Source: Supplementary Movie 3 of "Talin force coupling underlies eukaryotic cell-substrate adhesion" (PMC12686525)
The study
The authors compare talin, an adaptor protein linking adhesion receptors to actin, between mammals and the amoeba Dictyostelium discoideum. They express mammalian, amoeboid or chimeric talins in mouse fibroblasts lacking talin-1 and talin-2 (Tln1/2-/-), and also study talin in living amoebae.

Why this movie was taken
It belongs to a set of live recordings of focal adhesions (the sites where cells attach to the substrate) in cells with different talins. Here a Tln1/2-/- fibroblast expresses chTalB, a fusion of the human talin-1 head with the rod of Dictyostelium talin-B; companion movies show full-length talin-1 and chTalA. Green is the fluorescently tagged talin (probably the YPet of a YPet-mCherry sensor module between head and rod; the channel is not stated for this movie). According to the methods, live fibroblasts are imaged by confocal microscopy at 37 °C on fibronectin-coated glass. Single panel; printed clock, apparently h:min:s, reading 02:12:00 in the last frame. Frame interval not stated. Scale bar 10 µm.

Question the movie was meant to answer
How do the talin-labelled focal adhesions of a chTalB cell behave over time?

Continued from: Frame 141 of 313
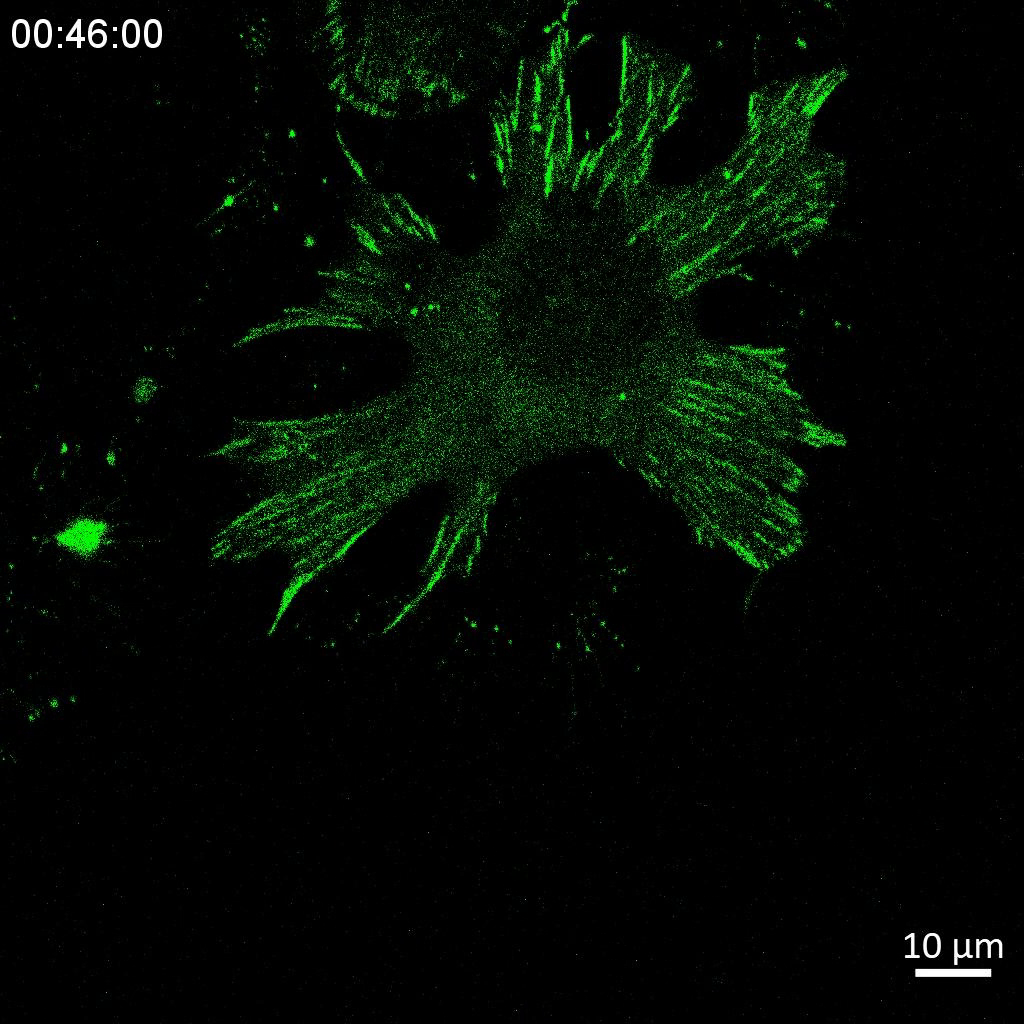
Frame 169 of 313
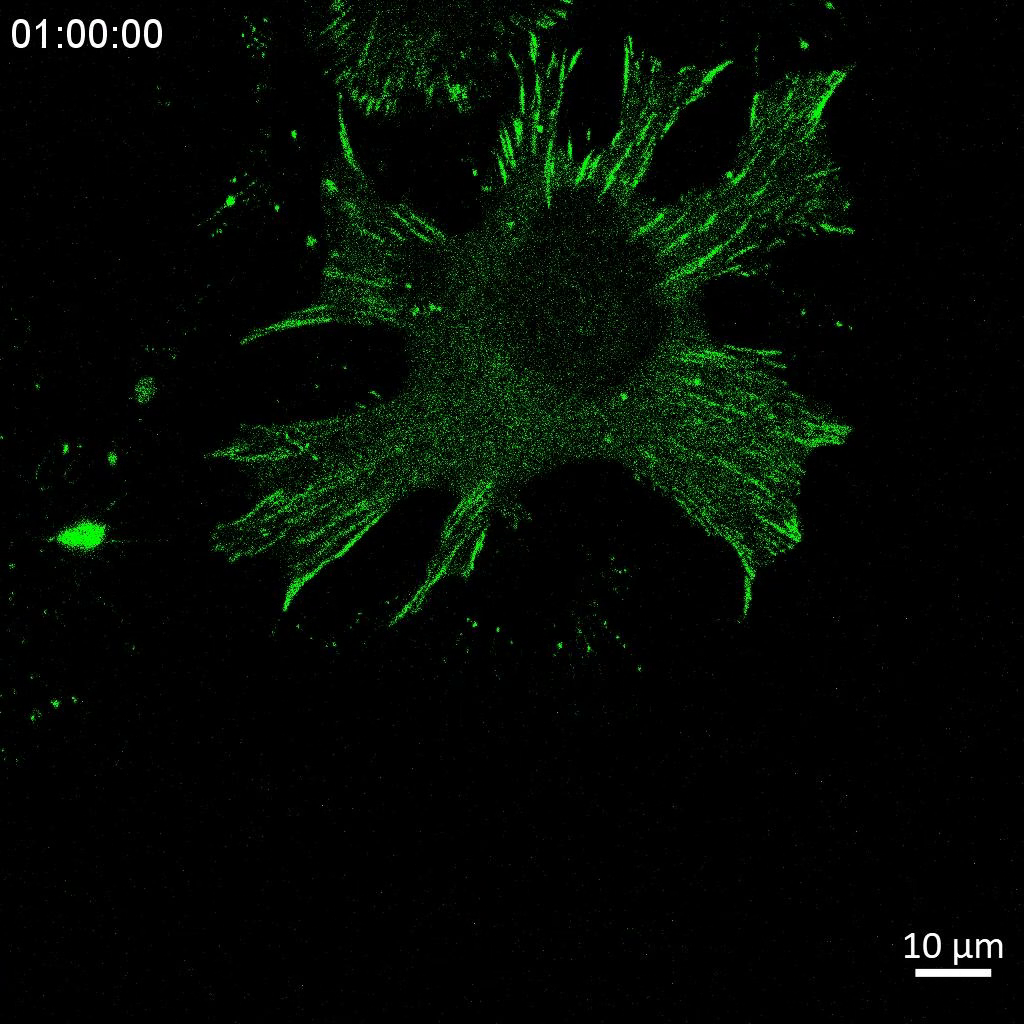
The chTalB cell reinforces anchors on some flanks while its lobe edges hollow out between fixed points. At the lower right corner, the broad plaque is lost and the edge draws in beside it, while the faint strand beyond gains chTalB from about 53 min, becoming a curved streak roughly 10 µm long. Probably it now bears load as the surrounding membrane retracts, though bundling of talin in a narrowing process could also brighten it.

The upper left lobe spreads gradually around its existing cluster and merges with the neighbouring spike, which thickens, so spreading again uses an established contact. The right side of the top lobe builds a new streak reaching outward by about 5 µm, while its left side thins into separate fingers.

In the upper right lobe, inner plaques near the nucleus persist and strengthen, so inner anchors are not uniformly traded away as I suggested. The lower left spike shortens by about 3 µm, consistent with partial slippage or disassembly.

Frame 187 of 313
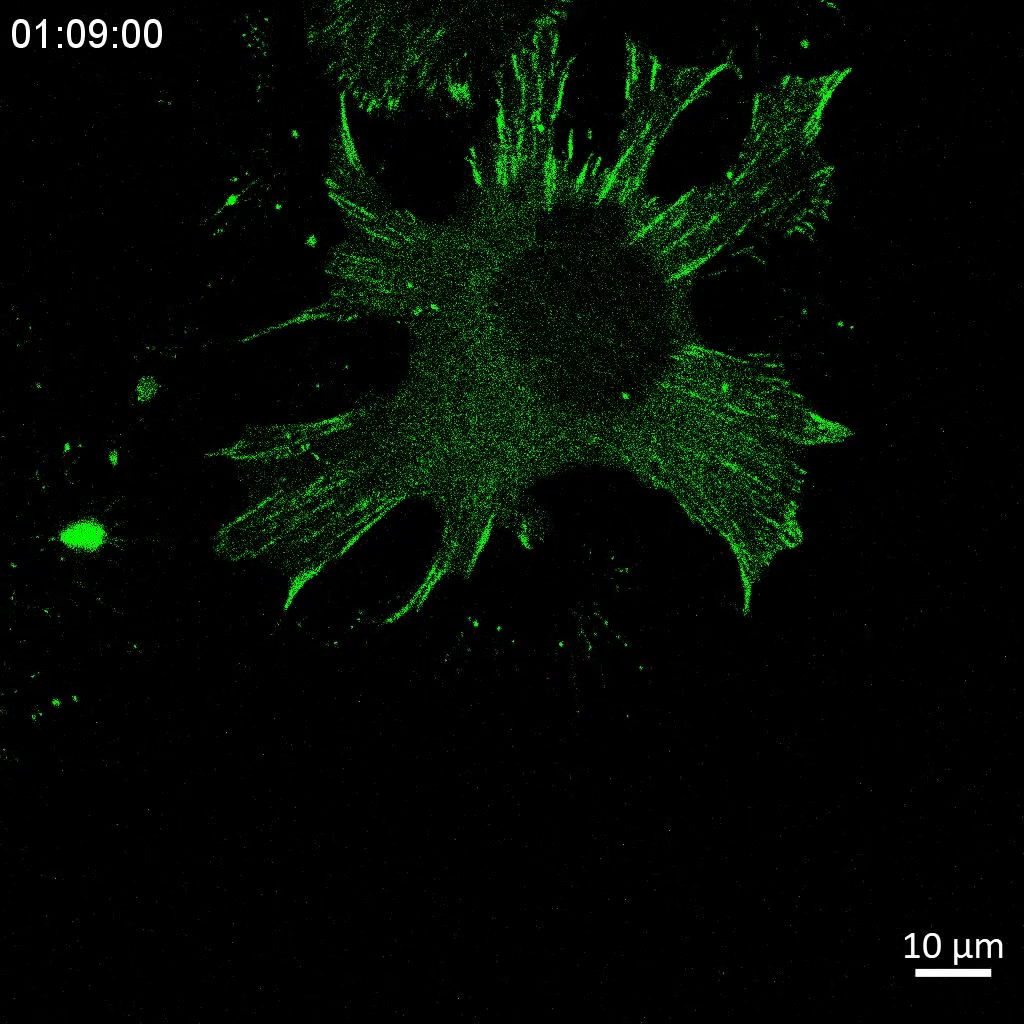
The chTalB cell goes on exchanging contacts at its margins while its main anchors hold, so it reshapes locally without shifting as a whole. The left spike, which earlier thickened into a strong streak, thins to a faint line while its tip barely moves. This suggests that talin is lost from the contact, or the process narrows, before the far end lets go. The lower lobe again loses membrane between its supports, leaving the curved tether and a shorter streak as separate prongs, so its regrowth was only partial.

Beside it, the concave edge sends out a small protrusion that gains a chTalB streak by about 1:07. Another short plaque lengthens beside the top lobe as the edge fills the adjoining cleft by 2–3 µm. New membrane advance can therefore still recruit the hybrid talin.

In the upper right lobe, the side spike withdraws and short plaques gather along the retracted edge, while the inner plaques and the large outer one persist. Slow, uneven turnover still fits best.

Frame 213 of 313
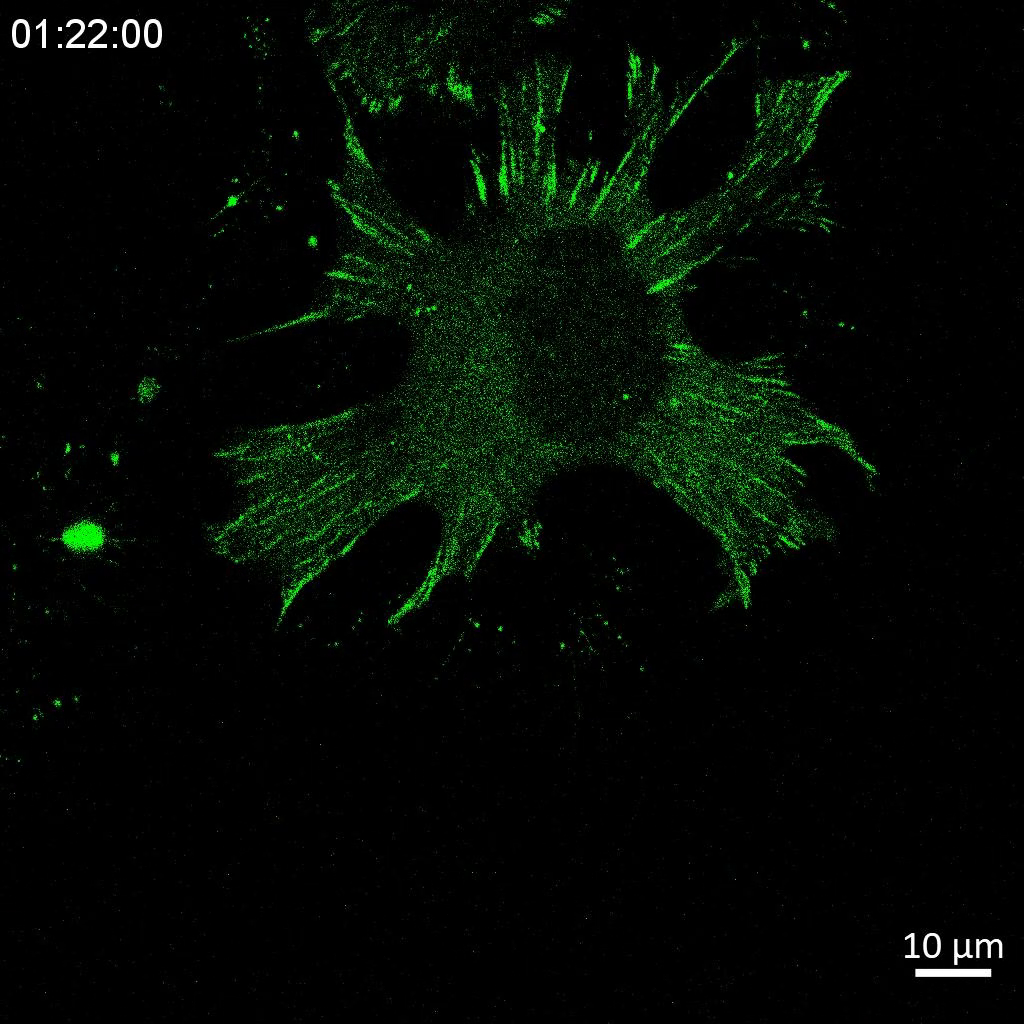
The chTalB cell lets part of its top lobe recoil and then rebuilds it within minutes, so losing the membrane sheet does not mean losing the foothold. Between about 1:13 and 1:15 the left half of this lobe collapses to thin strands, while short plaques at its base remain and stay bright. By 1:20–1:22 membrane signal and parallel chTalB streaks refill the same tracks. Probably contractility pulls the sheet back while a few tethers hold, and renewed protrusion follows them, as in the lower lobe but faster.

The left streak repeats this cycle. It loses nearly all its talin by about 1:12–1:14, down to a thread leading to a distant spot, then regains a strong streak along almost the same track by 1:18. Its earlier thinning was therefore not a final release.

The inner plaques of the upper right lobe persist but their inner ends move toward the cell centre by about 2–3 µm, so these long-lived anchors also slide or grow inward. Elsewhere, the lower right lobe sends a spike outward by about 5–6 µm as the edge beside it hollows, and the lower left lobe fills in between its plaques. Persistent adhesions and active remodelling therefore coexist.

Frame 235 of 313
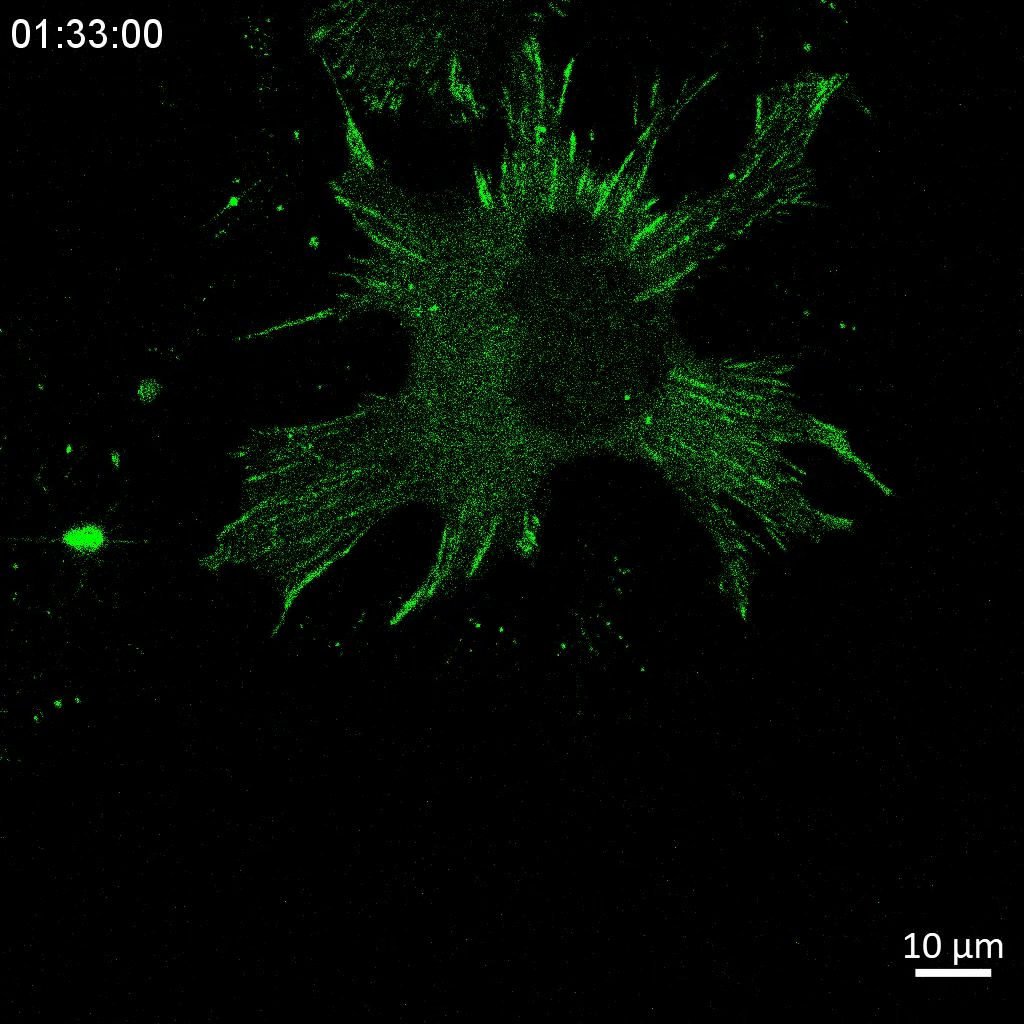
The chTalB cell shifts part of its grip inward while most of its radial attachment pattern survives another eleven minutes. On the right of the top lobe, the long outer streak draws back by about 5 µm and its neighbours thin, while plaques at the lobe's base brighten and crowd together. Probably load and talin pass to inner sites as the outer contacts weaken, so replacement here runs opposite to the outward exchange seen earlier.

The plaque on the near edge of the upper right lobe creeps gradually toward the nucleus by about 2 µm, then dims clearly by 1:33. Its neighbour brightens, which again pairs sliding with talin loss and shows that inner anchors are durable but not permanent.

The lower right spike lengthens by about 3 µm and thickens with chTalB, and a second streak sharpens at the corner as membrane hollows between them. Meanwhile, the lower left lobe withdraws its upper tip slightly as its lower tip persists. Slow, site-dependent turnover still fits.

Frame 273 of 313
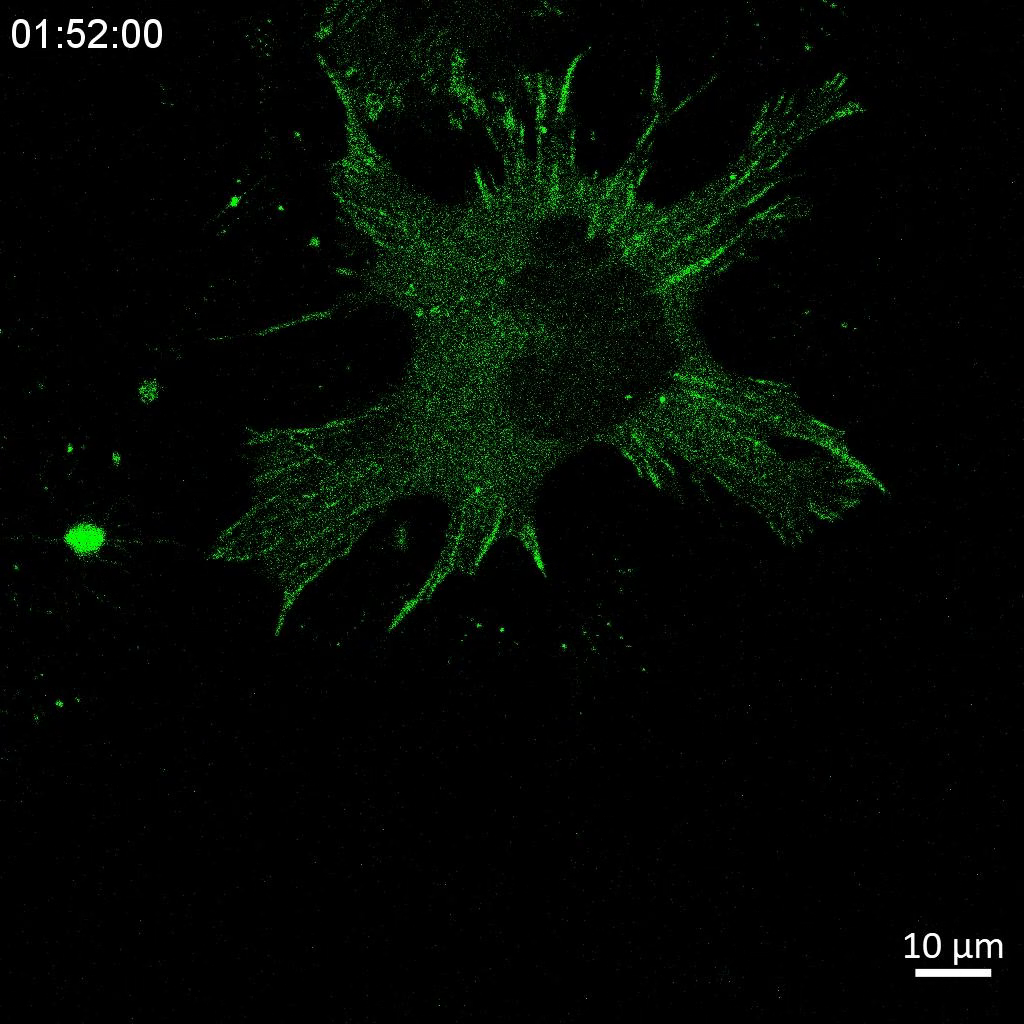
The chTalB cell gives up the lowest foothold of its lower right lobe and rebuilds grip on either side of it. That spike fades from about 1:39, is reduced to a faint strand by 1:49 and is almost gone by 1:52, drawn in by roughly 15 µm. Short plaques sharpen along the concave edge near the nucleus, probably as tension shifts inward. Meanwhile, membrane fills the hollow between the two outer streaks, so spreading again follows surviving anchors.

In the upper right lobe, the plaque nearest the cleft brightens at about 1:36–1:39 while its inner end jumps outward by about 2–3 µm, then it largely holds. This outward shift opposes actomyosin pull, so it probably reflects talin loss at the inner end with assembly farther out, although brief local relaxation could also do it. If this is the plaque that dimmed at 1:33, its dimming was not a commitment to disassembly.

On the upper left, the spike becomes a continuous chTalB streak up to the neighbouring cell's corner plaque, and by 1:50–1:52 the top lobe's left fingers meet that cell's plaques, so the two cells now share ground. Base plaques of the top lobe dim after 1:45. The lower left lobe and the curved lower tether persist.

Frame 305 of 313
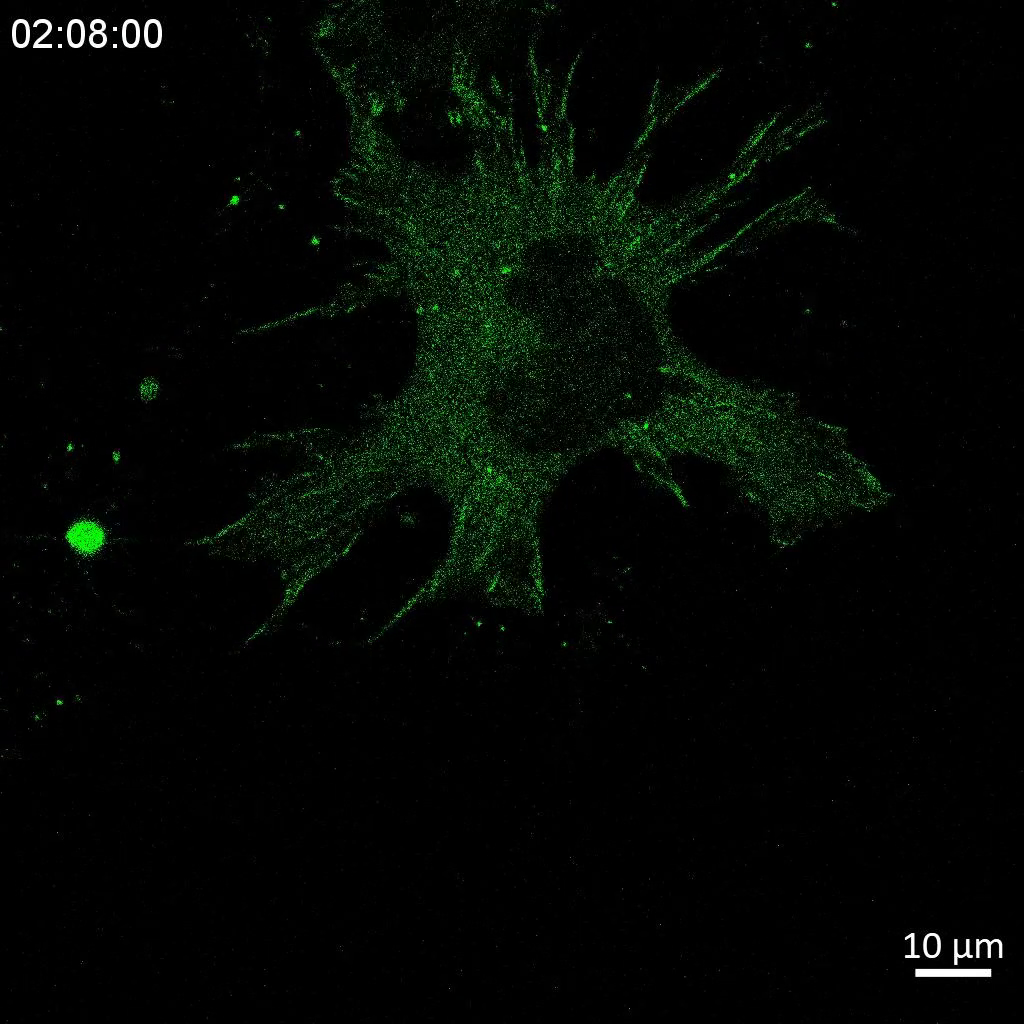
The chTalB cell loses talin from many inner anchors and re-spreads along its lower edge. Between the curved tether and the neighbouring prong, membrane advances by about 1:58, draws back by 2–4 µm around 2:00–2:02 and then refills further out. The prong side ends about 5 µm ahead, so protrusion advances by fits and starts along surviving contacts. On the left, the streak fades almost completely by 2:00–2:02 and regains a fainter chTalB line by about 2:04, again along its old track. At the upper left, the thin link to the neighbouring cell broadens into a membrane-wide bridge.

In the upper right lobe, the strong plaque nearest the cleft thins from its inner end while chTalB persists farther out and that side extends by about 5 µm. This supports talin loss inside with assembly outside. The lobe's main tip meanwhile retracts a similar distance, leaving separate fingers. Along the concave edge near the nucleus, several short plaques fade while one lengthens outward.

Plaque area falls by about 40% while the diffuse pool hardly changes, suggesting net talin release or reduced tension. A slight focal shift or bleaching could exaggerate this, but spots stuck on the glass stay sharp. The radial layout endures, but many individual plaques do not.

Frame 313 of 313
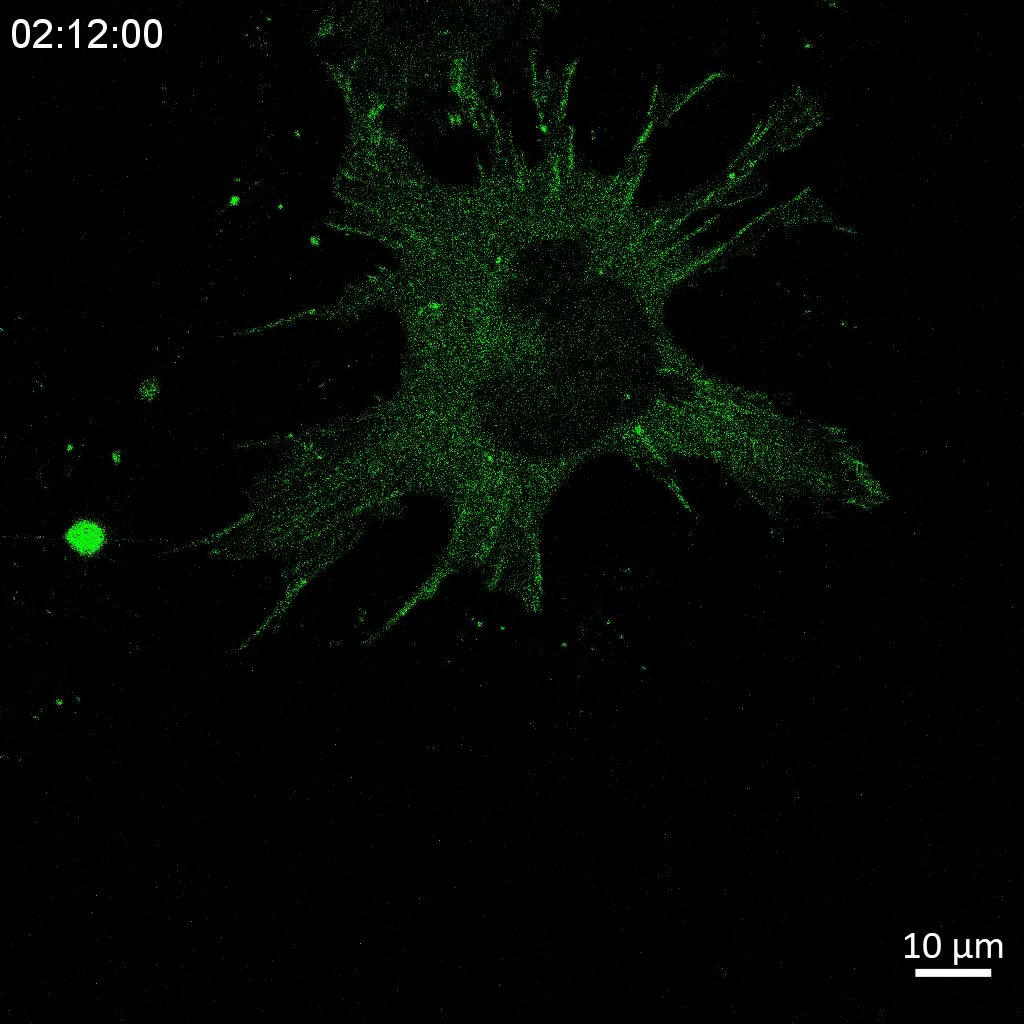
The chTalB cell ends the recording still trimming membrane between footholds that hold. In the lower lobe, the sheet beside the curved tether hollows again by about 2–3 µm within a minute or so, so that part of the advance was brief, but the part beside the prong keeps most of its gain. The underside of the lower right lobe also draws in by about 4–5 µm, mostly after 2:09. Contractility probably pulls back sheet with few strong contacts. Meanwhile, membrane refills part of the fingered upper right tip, and the streak on the right of the top lobe stays anchored.

Over two hours, the radial layout and several tethers endure without clear net migration, while individual plaques form, shorten, slide and dissolve. This cell therefore shows slow, local turnover rather than none. The human head with the talin-B rod evidently supports anchorage; whether that rod slows turnover needs comparison with full-length talin-1, and talin exchange within plaques would need bleaching recovery.

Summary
In this fibroblast, adhesion depends on chTalB, whose human head probably engages integrin while its talin-B rod links to actin. From about 0:01, talin concentrates in radial plaques across several lobes, consistent with anchors resisting inward contractility. Many hold for tens of minutes, but turnover proceeds locally. The lower lobe collapses at 27–31 min. The tall top-lobe plaque shortens from its outer end, is pulled inward at 37–39 min and is essentially gone by 42 min. From 0:46 to 1:07, new streaks form on outward spikes while edges hollow between fixed points. Part of the top lobe recoils at 1:13–1:15 and refills by 1:22. By 1:33 grip shifts inward in places, and by 1:52 the lowest right-hand spike is lost and the upper left side meets a neighbouring cell. At 2:12 the cell still sits in place with a radial, lobed shape, but plaques are fewer and fainter relative to diffuse talin. Anchorage thus persists as a pattern while its individual contacts are replaced.

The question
The movie answers that chTalB adhesions are long-lived but not static. The shared lobe layout at frames 99, 141, 235 and 313 shows that the cell barely migrates. Frames 113–141 show loss of the lower-lobe contacts and the tall plaque, frames 169–213 show new streaks and rebuilding, and frames 235–273 show loss of the lower right spike. About 59% of plaque area is still plaque 24 min later and 43% after an hour. The same measure gives 41% and 20% in the companion talin-1 cell, which moves about 16 µm, and 74% and 57% in the companion chTalA cell. "Lack of turnover" is therefore fair only as slow relative to talin-1. There is one cell per talin, overlap also falls when a cell moves, and it does not measure plaque lifetimes, so the rod's effect needs more cells with tracked plaques.

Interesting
Protrusion repeatedly refills along surviving tethers, in the lower lobe, the top lobe (1:13–1:22) and the left streak, which nearly vanishes and returns twice (about 1:13 and 2:01). Remaining contacts may guide regrowth, or the fibronectin may be patchy. I am fairly confident of the pattern, not the cause. Cutting single tethers by laser and imaging membrane with labelled fibronectin would test it.

Talin-positive spots below the cell, outside its edge, remain near the same places from 0:01 to 2:12, though some fade. They may be membrane-bound adhesion remnants torn off during retraction, perhaps before recording. This is moderately likely, since debris could look similar, but the talin-1 cell also leaves spots where it retracts. Integrin and membrane co-labelling, with recording from initial spreading, would tell.

Plaque area falls by more than half from about 0:50 to the end, while diffuse talin changes little. Talin may be leaving adhesions as tension falls. Spots on the glass dim somewhat but do not broaden, so bleaching may contribute and a simple loss of focus is less likely; confidence is moderate. Z-stacks with paxillin and myosin labels, plus traction measurements, would separate these.

